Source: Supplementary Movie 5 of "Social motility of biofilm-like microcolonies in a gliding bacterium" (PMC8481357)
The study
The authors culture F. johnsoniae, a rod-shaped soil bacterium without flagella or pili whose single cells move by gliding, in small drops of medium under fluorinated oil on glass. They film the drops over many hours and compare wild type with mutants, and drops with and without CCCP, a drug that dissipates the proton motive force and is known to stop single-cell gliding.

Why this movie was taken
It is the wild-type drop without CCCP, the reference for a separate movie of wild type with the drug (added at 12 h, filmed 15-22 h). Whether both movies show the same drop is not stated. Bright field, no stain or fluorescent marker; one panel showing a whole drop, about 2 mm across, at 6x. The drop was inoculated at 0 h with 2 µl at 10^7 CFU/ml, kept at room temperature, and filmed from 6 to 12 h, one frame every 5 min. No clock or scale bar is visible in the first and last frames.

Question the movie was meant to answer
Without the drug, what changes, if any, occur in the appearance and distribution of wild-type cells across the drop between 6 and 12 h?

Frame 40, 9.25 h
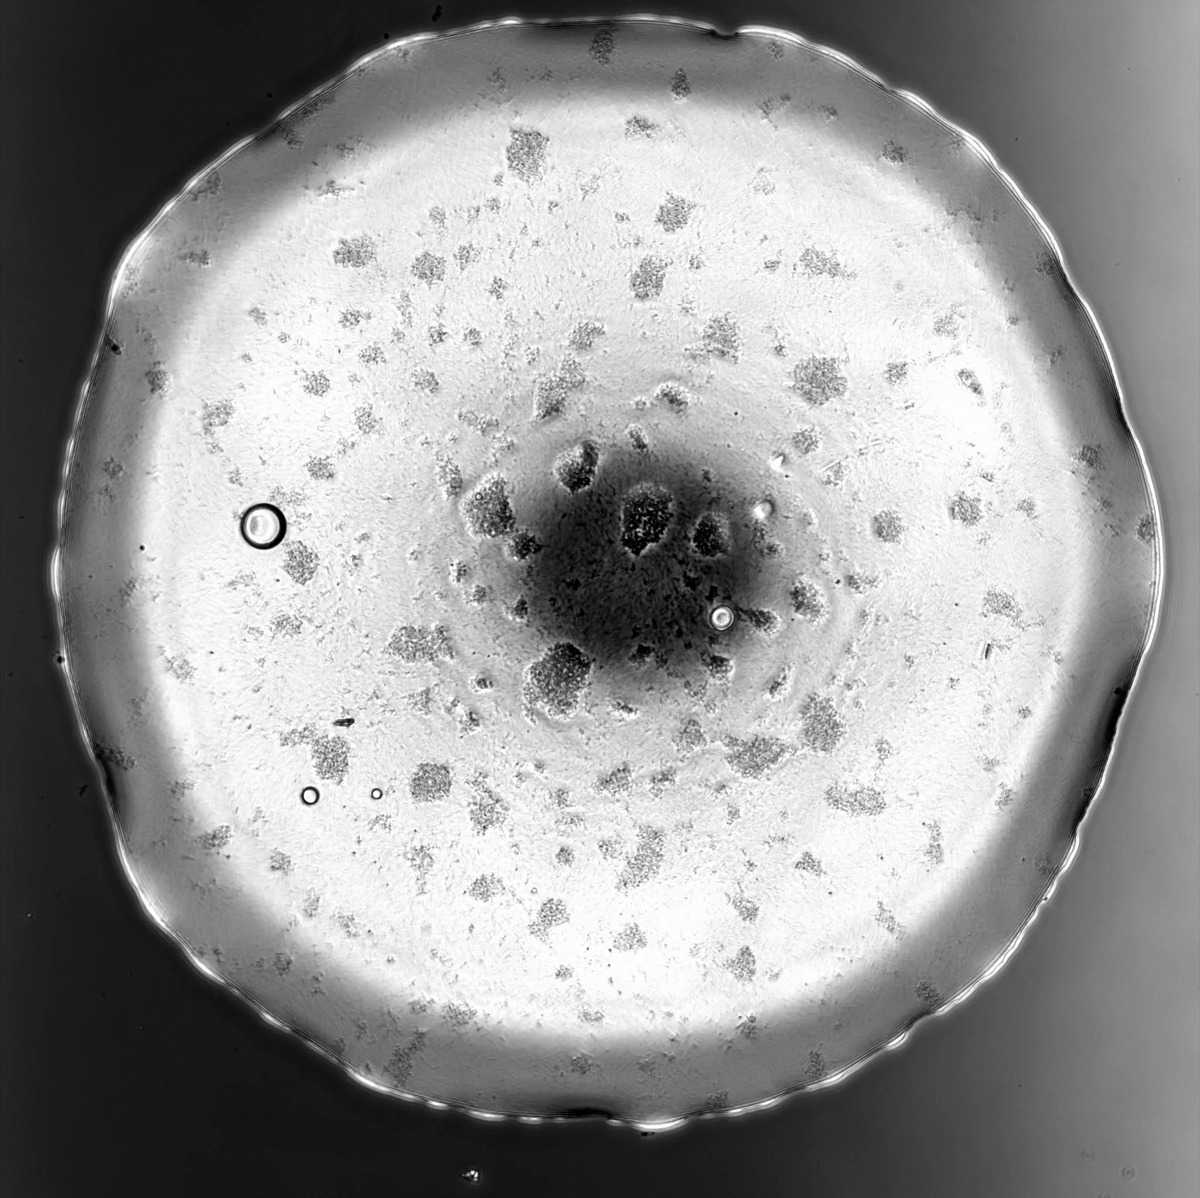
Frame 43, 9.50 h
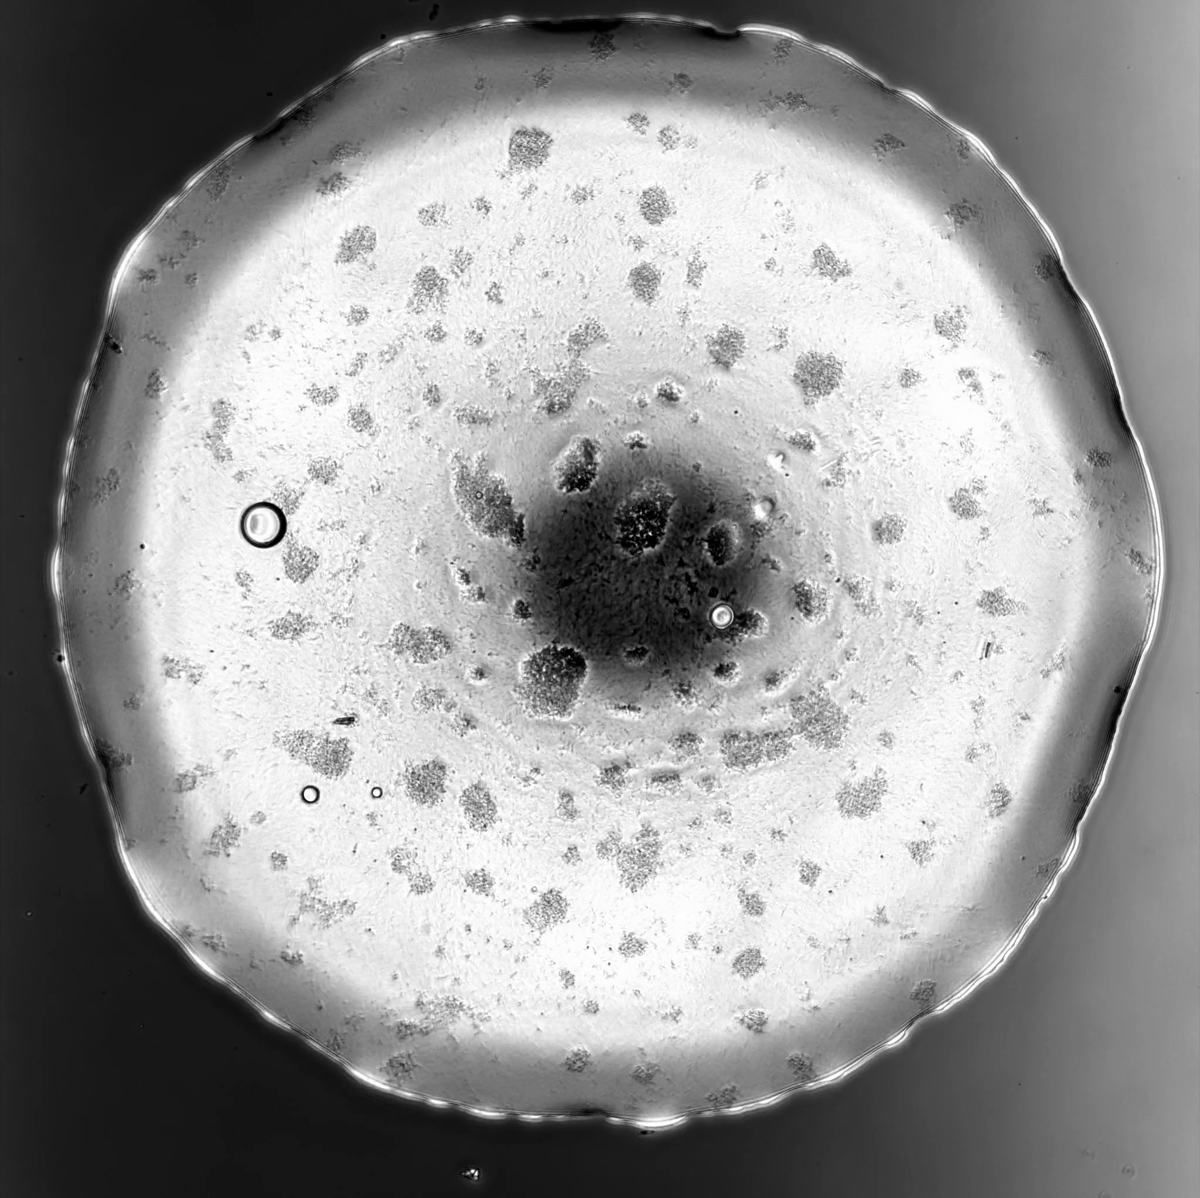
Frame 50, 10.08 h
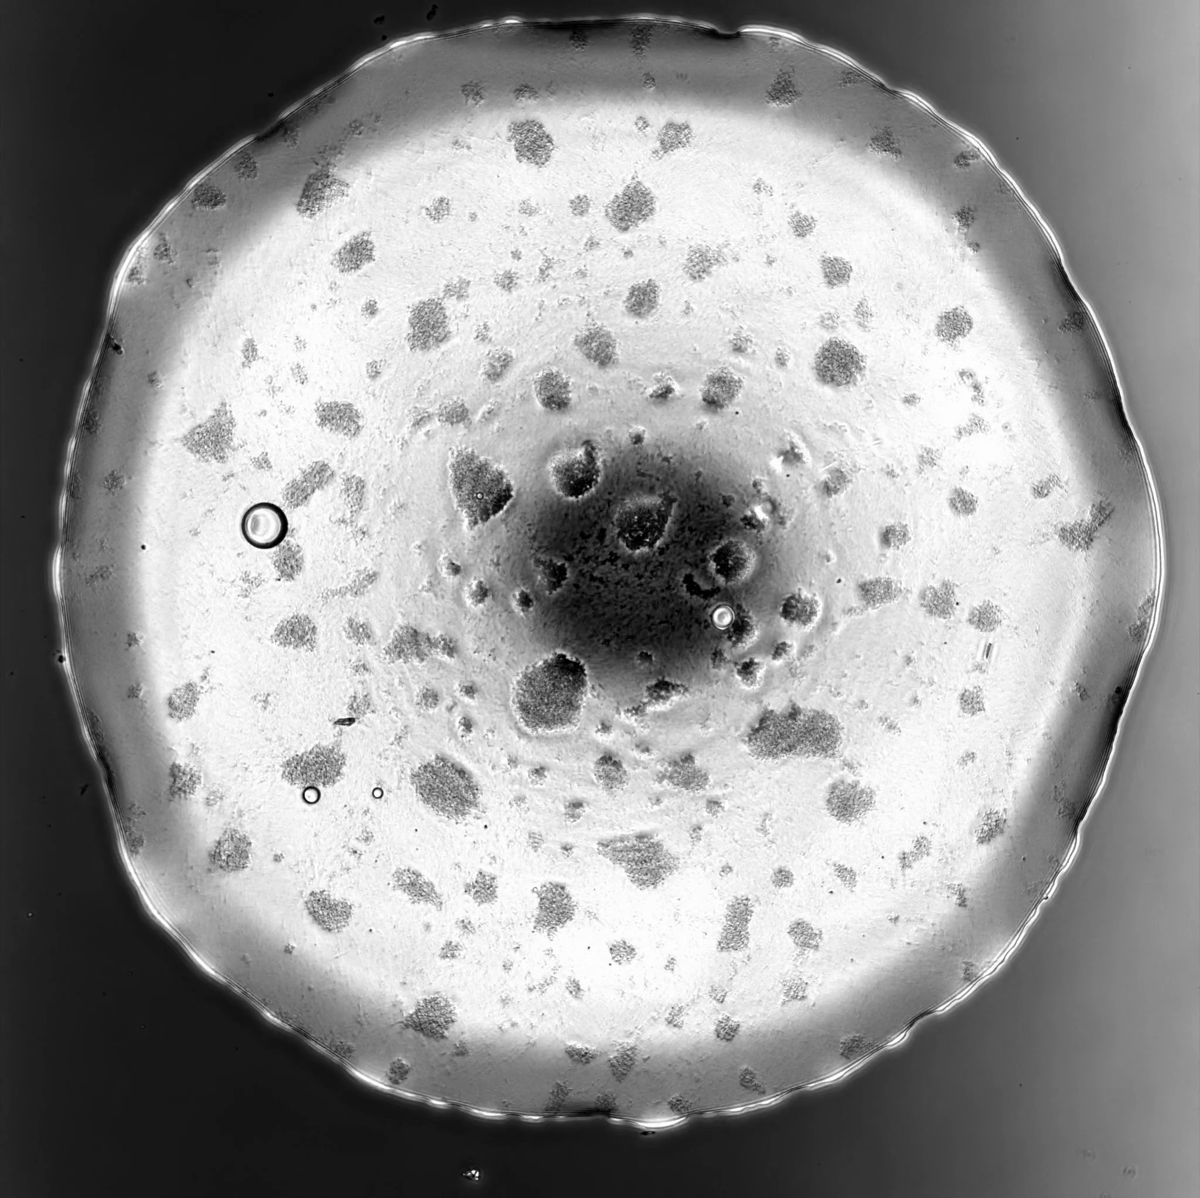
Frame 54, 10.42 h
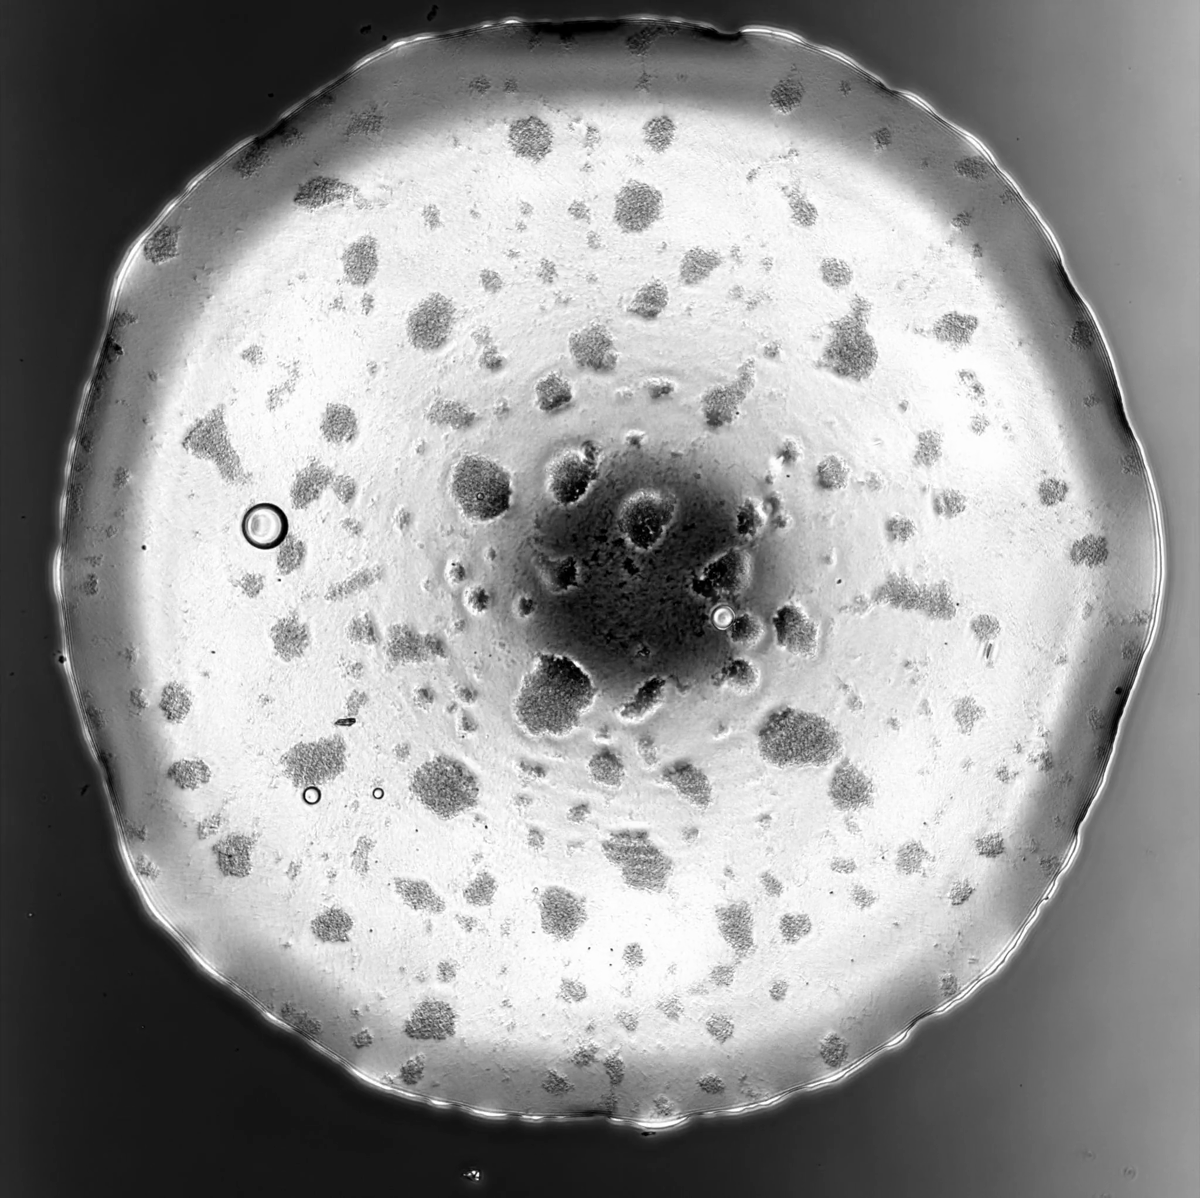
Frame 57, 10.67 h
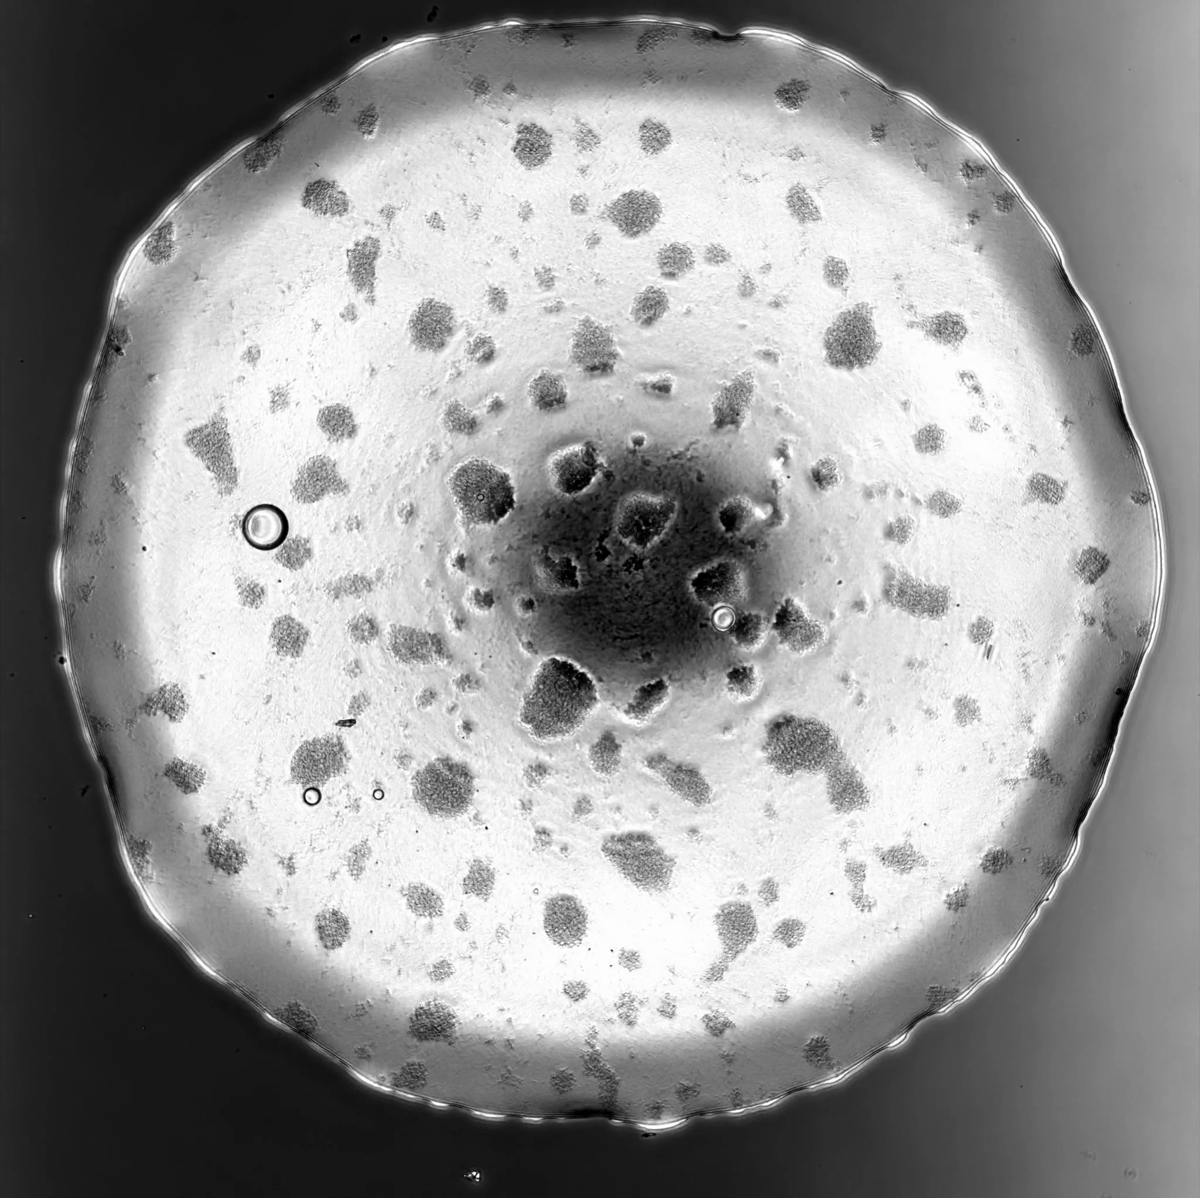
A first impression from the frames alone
One established cluster appears to travel about its own width while neighbours stay pinned. The notes say clusters hold position, but the right-hand central cluster appears to shift toward the rim-side ringed body, roughly 90 µm between 9.25 and 11.08 h (rough reading of the contact sheets). Over the same period the ringed body and the upper central cluster hardly move. About half the shift seems to come before 10.25 h, before any clear fusion. Whole-drop flow or stage drift would move its neighbours too. A cluster may therefore move as a unit, driven by unequal gliding of its attached cells. Gaining cells on one side and losing them on the other could look the same. A new group also forms above it around 10.4 h, so its identity must be tracked with care.

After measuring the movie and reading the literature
A bacterial cluster crawls its own width
One clump of gliding bacteria really does move about its own width in under two hours, mostly before any obvious fusion, but it is not the only clump that moves, and moving clumps are the main discovery of the paper the movie comes from.

What this movie cannot show comes first: no cells are labelled, frames are 5 min apart, and the drug was not added during the move, so neither the cause of this displacement nor whether the same cells travelled was tested.

The displacement itself is real. After stage drift is removed with a fixed ring, which agrees with a speck outside the drop, the cluster can be followed in every frame. A dark-core track gives about 79 µm between 9.25 and 11.08 h; outlines read by eye give about 88 µm for a cluster first about 70 x 81 µm. In the first 45 min it moves down and right, pauses, and only afterwards absorbs a dark streak at about f52-56, its core then swinging left. Roughly two thirds to three quarters of the net shift precedes that fusion. In the first leg its trailing edge advances 52 µm and its leading edge 56 µm at nearly constant size, and 89% of the original footprint is vacated. Fusion alone or two confused clusters would not do this; exchange of cells at the edges could contribute.

The reader's contrast with pinned neighbours holds for the upper central cluster, not for the drop. Over the same frames, 5 of 15 tracked clusters moved more than their own diameter. This needs care: only 15 of 47 clusters survived the tracking rules and their median area grew 1.65-fold. Own-width moves are also uneven: 2 of 26 later in this drop, and 0 of 46 and 4 of 44 in another untreated wild-type drop. With CCCP, 0 of 42 and 0 of 45 moved even half a diameter, against 9 of 46 and 16 of 44 in that untreated drop. These are single drops. Directions were no more coherent than chance at 9.25-11.08 h, but were somewhat coherent slightly later, a shift of about 11 µm, far below the target's.

The best explanation for this one cluster is active movement as a body, then a merger. That unequal forces from attached cells drive it is inference.

It is not new. The source paper's title result is this motility. It plots wild-type displacement and velocity, separates movement from growth and merging, shows the CCCP effect, and leaves the mechanism open while proposing fluorescent-cell tracking. A referee also called the propulsion mechanism hypothetical. A later paper, PMC10936215, repeats the description. What remains is a well-resolved single example of a published behaviour.

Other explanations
1. Treadmilling (gain at the front, loss at the back): about 15% as main cause of the first leg. For: bits at the right edge may join at f44-46; tracked clusters in this drop grow 1.65-fold in median area, so recruitment is common. Against: the target's size is nearly constant and both edges advance alike. Not excluded without labelled cells.
2. Fusion only: about 3% for f40-49, because roughly 65-75% of the net shift precedes the visible fusion. It probably explains much of the later leftward leg and the widening to 108 µm.
3. Two clusters confused: under 2%; followed in every frame, and the new group above stays separate to f62.
4. Stage drift or whole-drop flow: about 1% for the target. Drift was removed, the ringed body and upper cluster stay, and tracked directions at f40-62 are no more coherent than chance (0.16 against about 0.23). Against: at f49-71 they are more coherent than chance (0.36 against about 0.17, mean shift about 11 µm), so a weak common component later is possible but far smaller than 88 µm.
5. Attraction to the ringed body or to another cluster: not tested, about 3% as cause of the first leg. A referee noted clusters attracted before touching; the second leg does point at the joining streak.

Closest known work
PMC8481357 (opened; the source and nearest): same organism, movies and phenomenon, with displacement and speed plotted. Left as new: only a frame-by-frame description of this one cluster, which adds no principle. PMC10936215 (opened around 'zorb'): restates that zorbs migrate, merge and grow, and tests mutants; not this cluster. PMC7918930 (not opened; abstract opening): spreading of film-like colonies on agar. PMC8132470 (not opened; abstract opening): pili-driven Neisseria aggregates, a different motor.

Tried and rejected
Automatic whole-outline segmentation lost the target from f44 in the dark centre and was discarded; its overlap figures are not used. Replaced by a dark-core mask and hand-read outlines. The first population tracker returned nothing for CCCP frames 1-23 and no fjoh_0352 line; replaced by a dark-only tracker with a better drift box. fjoh_0352 gave only 3 full tracks, so no rate is claimed. gldD forms no clusters, so it is no motility control. The claim that own-width movement is common was narrowed after counting. Peer-review text extraction failed; three pages were viewed as images.

